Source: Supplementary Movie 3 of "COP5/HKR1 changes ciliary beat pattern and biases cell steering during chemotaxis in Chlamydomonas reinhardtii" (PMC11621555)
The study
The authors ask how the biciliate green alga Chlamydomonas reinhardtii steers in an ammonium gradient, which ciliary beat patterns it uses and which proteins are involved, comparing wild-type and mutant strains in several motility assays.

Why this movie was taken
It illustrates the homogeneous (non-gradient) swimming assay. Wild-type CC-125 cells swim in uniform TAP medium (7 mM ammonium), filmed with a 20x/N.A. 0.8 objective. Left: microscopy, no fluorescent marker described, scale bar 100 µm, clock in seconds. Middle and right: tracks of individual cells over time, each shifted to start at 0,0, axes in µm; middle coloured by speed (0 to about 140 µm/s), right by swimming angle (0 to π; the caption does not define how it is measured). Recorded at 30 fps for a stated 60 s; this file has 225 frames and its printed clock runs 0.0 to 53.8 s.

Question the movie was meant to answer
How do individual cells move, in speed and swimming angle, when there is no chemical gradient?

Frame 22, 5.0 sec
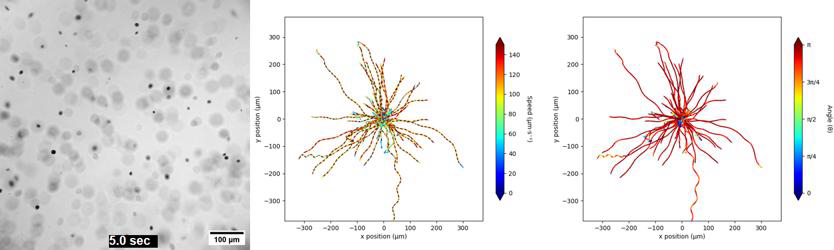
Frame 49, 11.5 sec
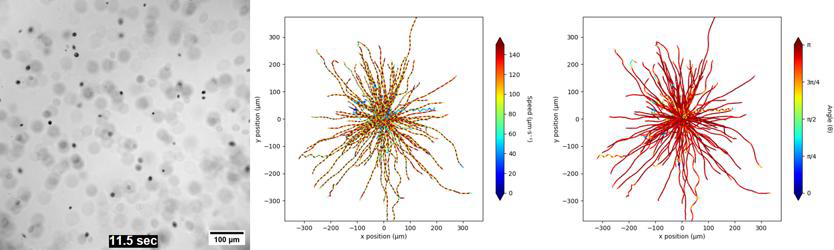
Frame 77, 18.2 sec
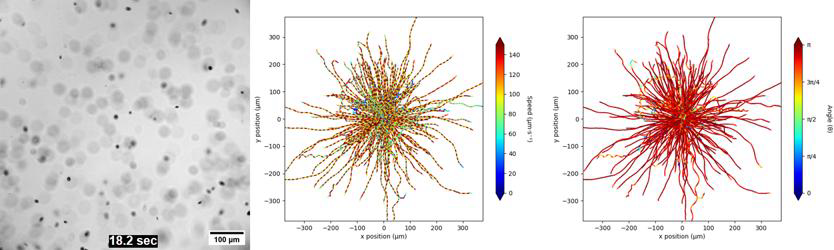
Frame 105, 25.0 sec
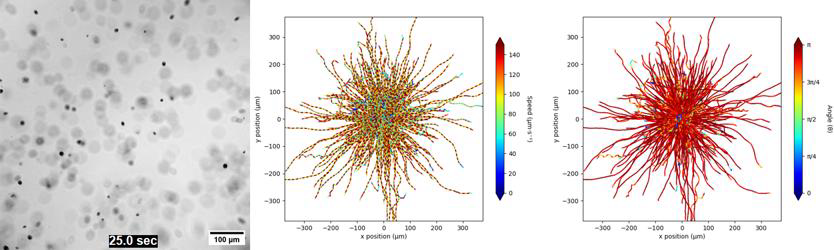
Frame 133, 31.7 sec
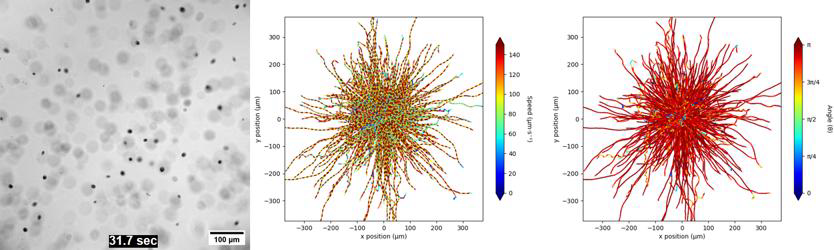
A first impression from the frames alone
Two kinds of sharp turn: some cells turn at full speed, others nearly stall. In the speed plot, the upper-left hook and the early lower-left kink stay at high speed while the angle falls to roughly π/2 or lower. The hook right of the origin, and a track about 290 µm below it, instead drop to low speed while bending. The notes treated turns as one class. Inference: a fast turn fits a difference in stroke between the two cilia while both keep pulling, whereas a stall-and-turn fits lost synchrony or a brief stop. Motion in depth or track swaps could also produce either pattern. Only a few events are visible.

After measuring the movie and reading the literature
Algal sharp turns: one likely tracking swap
Of four sharp turns noted in tracks of swimming algae, one is very probably two passing cells joined by the tracking software, one may be the same error or a real slow turn, one is probably a cell leaving the picture and one could not be traced, so the movie does not show two kinds of turn.

First, what could not be tested: the file holds about one raw frame in eight, so no identity swap is seen as it happens, and cilia are never resolved. One of the four events, the lower-left kink, could not be matched to any cell.

The claim was that Chlamydomonas in uniform medium make two kinds of sharp turn, fast and nearly stalled. Three of four events look as described in the plots. The event below the origin does not: its tip advances a normal step at the bend.

The same cells appear in the microscopy panel, so plotted tracks can be checked against them. Three of three ordinary tracks matched with y flipped and no time lag.

The upper-left 'fast' hook fails this check. Its cell is found to 0.74 px in frames 23-26. A small cell of the same size then lies on the straight continuation in both following frames, a coincidence expected about once in 20,000 at random places, while a clearly larger cell crosses at the bend. A swap is the likely reading, although that larger cell's own path is not straight.

The 'slow' hook is less certain. A fast cell appears to pass straight through while a slow cell, already in view, carries the track away at about 58 µm/s. The permanent colour change fits. Against this, the plotted path matches no better than the best of 41 wrong times, and the fast cell would have to blur abruptly; a real turn with a brief focus change remains possible. The third event probably belongs to a cell leaving the top of the field, with only a modest margin over the null.

So one of four events is firmly reassigned, two probably, and one is open. No fast turn has been confirmed in a raw cell, and the two-kinds reading has no secure pair of examples. In one other movie, taken in a gradient, speed at turns forms a single broad distribution that declines with turn angle, with link errors included.

Known biology already covers slow turns: lost ciliary synchrony slows and turns cells, and the source paper describes asynchronous turning and reversal with random reorientation. Its figures for this assay give averages only. Whether swaps affect its waveform counts was not measured; the strong fall with EGTA in Fig. 3 argues against swaps dominating them, although speed also fell. I would close the finding as unsupported, largely artefact.

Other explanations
1. Real fast turn by unequal strokes: about 10% for the upper-left hook; open for the kink. Cilia are not resolved, so mechanism is untested in all 4 events.
2. Real slow turn (lost synchrony or symmetric waveform): about 25-30% for the slow hook; a real cell turning out of and back into focus fits the sizes 10, 23, 10, 5 px.
3. Motion in depth: present (focus changes in the slow hook), could contribute to either reading.
4. Continuous turns, not two kinds: in the gradient movie the median ratio of minimum speed to run speed is 0.88, 0.88, 0.87, 0.83, 0.72, 0.52 with rising angle, each histogram broad and single.
5. Display blur: explains reading the 290 µm event as slow.

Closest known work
PMC9683786 (opened) is nearest: C. reinhardtii runs, tumbles and stops in speed/turning space, tumbles being slow and linked to lost synchrony. Same: a slow turn. Differs: single trapped cells; no full-speed turn class in the passages read. PMC7006616 (opened): TrackMate on Chlamydomonas; same method, no swap-made turns in passages read. Not opened: PMC12912684 (sperm tracking errors when paths cross), PMC3973360 (flagellar slips). Source PMC11621555 opened. Left as new: nothing biological; only the doubt over these particular tracks.

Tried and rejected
Summed-darkness path matching did not discriminate. Linear colour inversion failed. Re-tracking the raw panel gave 527 turns over 60° in 1,689 fast segments; the rate falls from 0.35 to 0.22 with neighbour distance, which suggests link errors but still leaves 0.22 among the most isolated, so crowding does not explain all of them. Two kink candidates rejected. My first report called most of the turns swaps; the added tests support that firmly for 1 of 4, so I narrowed it.

